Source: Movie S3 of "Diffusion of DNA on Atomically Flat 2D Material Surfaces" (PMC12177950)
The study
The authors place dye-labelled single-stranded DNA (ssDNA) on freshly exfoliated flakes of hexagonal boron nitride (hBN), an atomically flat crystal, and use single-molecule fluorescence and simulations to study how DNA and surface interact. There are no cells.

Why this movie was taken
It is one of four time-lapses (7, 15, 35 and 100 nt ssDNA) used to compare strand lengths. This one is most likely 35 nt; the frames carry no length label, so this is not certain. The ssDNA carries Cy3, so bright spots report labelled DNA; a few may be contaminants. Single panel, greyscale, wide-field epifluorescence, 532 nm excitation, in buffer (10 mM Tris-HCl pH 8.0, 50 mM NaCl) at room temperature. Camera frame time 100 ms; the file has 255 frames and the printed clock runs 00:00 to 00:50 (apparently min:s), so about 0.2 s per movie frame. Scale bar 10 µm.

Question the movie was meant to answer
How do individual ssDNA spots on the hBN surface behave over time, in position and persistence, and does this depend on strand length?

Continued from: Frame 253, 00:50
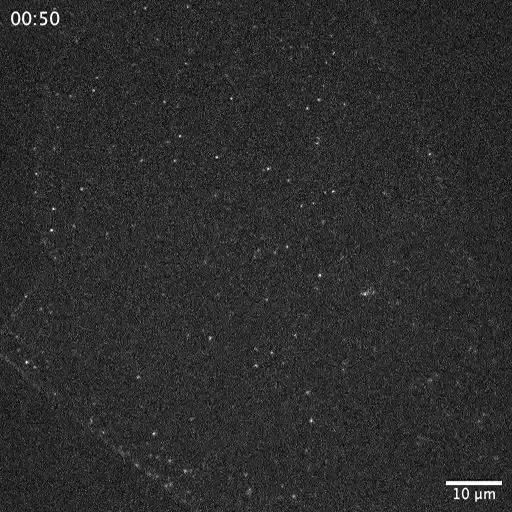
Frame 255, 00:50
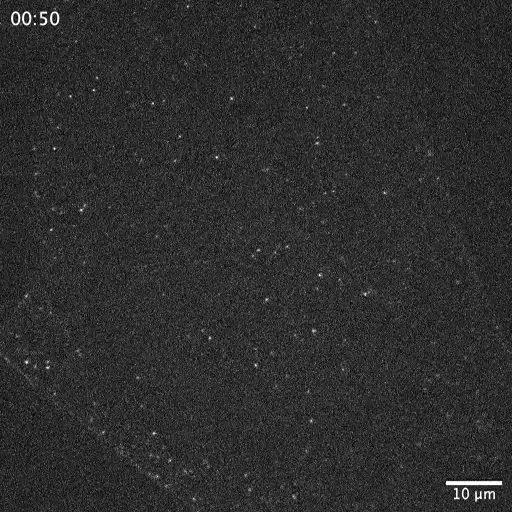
The DNA closes the movie with its most persistent address still lit. The site nearest the flake's middle, dimmer since 00:45 and weakest just before, brightens within one frame step to about half its earlier level and stays so in the last frame. It has fluctuated like this for five seconds without vanishing, so this is flicker of a retained emitter rather than a new arrival. The sliding strand beside it, about 1.4 µm away, remains visible and separate, so the two have not merged. The strand about 12 µm to the right holds throughout, as does the row farther right.

Elsewhere the signal shifts at mixed speeds. A strand toward the right margin brightens in place over both steps. One lower right of the middle appears in the last step alone, while two sites flash for one frame (about 0.2 s), one where faint signal already lay. Inside the left corner, a pair about 1 µm apart lights up.

On the left side, signal moves about 1 µm between neighbouring spots in the final step. The first keeps a faint remnant, so a short hop or independent flicker could explain it.

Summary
Single-stranded DNA binds hBN through many weak base-surface contacts, known from other work on layered materials. Here, Cy3 spots occupy the flake throughout, while the surface beyond it stays empty. From 00:00, strands fall on a range from fixed to mobile: about half of the long-followed ones hold position within about 0.1 µm, and about a quarter shift by more than 0.3 µm. Mobile strands creep, pause and set off again. One near the left edge travels about 1.6 µm between 00:26 and 00:28, rests, then moves about 1.8 µm from 00:33 to 00:35. Another wanders about 2.5 µm out and nearly 3 µm back from 00:36 to 00:41. Some slide 1.5–3 µm along straight lines over the movie. At other sites Cy3 flickers in place, and some strands come and go within one 0.2 s step. The central address dims for about 0.6 s at 00:28, recovers, then falls to about half brightness at 00:45 but stays lit. Visible numbers fall by about a fifth, mainly after 00:25.

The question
In position, strands are not all immobile. The central one and one in the lower interior stay within about 0.1 µm, whereas others slide or wander by 1–3 µm over seconds with long holds between moves. For tracks that could be linked, apparent diffusion is near zero for most and reaches about 0.04 µm²/s for the fastest tenth; faster motion would be blurred or unlinked. Many weak contacts plus traps would produce this, and exfoliated hBN is reported to carry non-emitting defects that temporarily bind DNA (PMC13195644). In persistence, spots last from one frame to the whole movie, with repeated relighting. Visible duration is not binding time, since blinking, bleaching and departure look alike. Length dependence cannot come from this movie alone. If file order follows length, the fraction of tracks that visibly move is about 70% in the 7 nt movie, 50% in the 15 nt one and 30% here, but again about 50% in the 100 nt one. Shorter strands thus look more mobile up to this length; the longest does not continue the trend in this simple measure.

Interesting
1. Several strands slide along straight lines with only about 0.05 µm sideways spread, such as one in the lower-left interior that moves about 2.5 µm and partly returns. Step edges that guide DNA in one dimension would explain this. I am confident of the straight tracks, less of the cause. Atomic force microscopy overlaid on accumulated localisations would test it.

2. Some addresses light repeatedly without moving, such as the one about 8.5 µm right of centre at 00:38–00:41. A retained blinking strand or repeated capture could explain it. Emission from hBN itself seems less likely, since pristine hBN in water did not fluoresce under 561 nm light elsewhere (PMC10533396), but a DNA-free control is needed here.

3. Strands move, stop and move again, and a trapped one can sit within about 1 µm of one that leaves. This suggests escape from individual traps rather than uniform friction. I am fairly confident of the stop-and-go. Measuring hold times on flakes with more or fewer defects would test the trap reading.

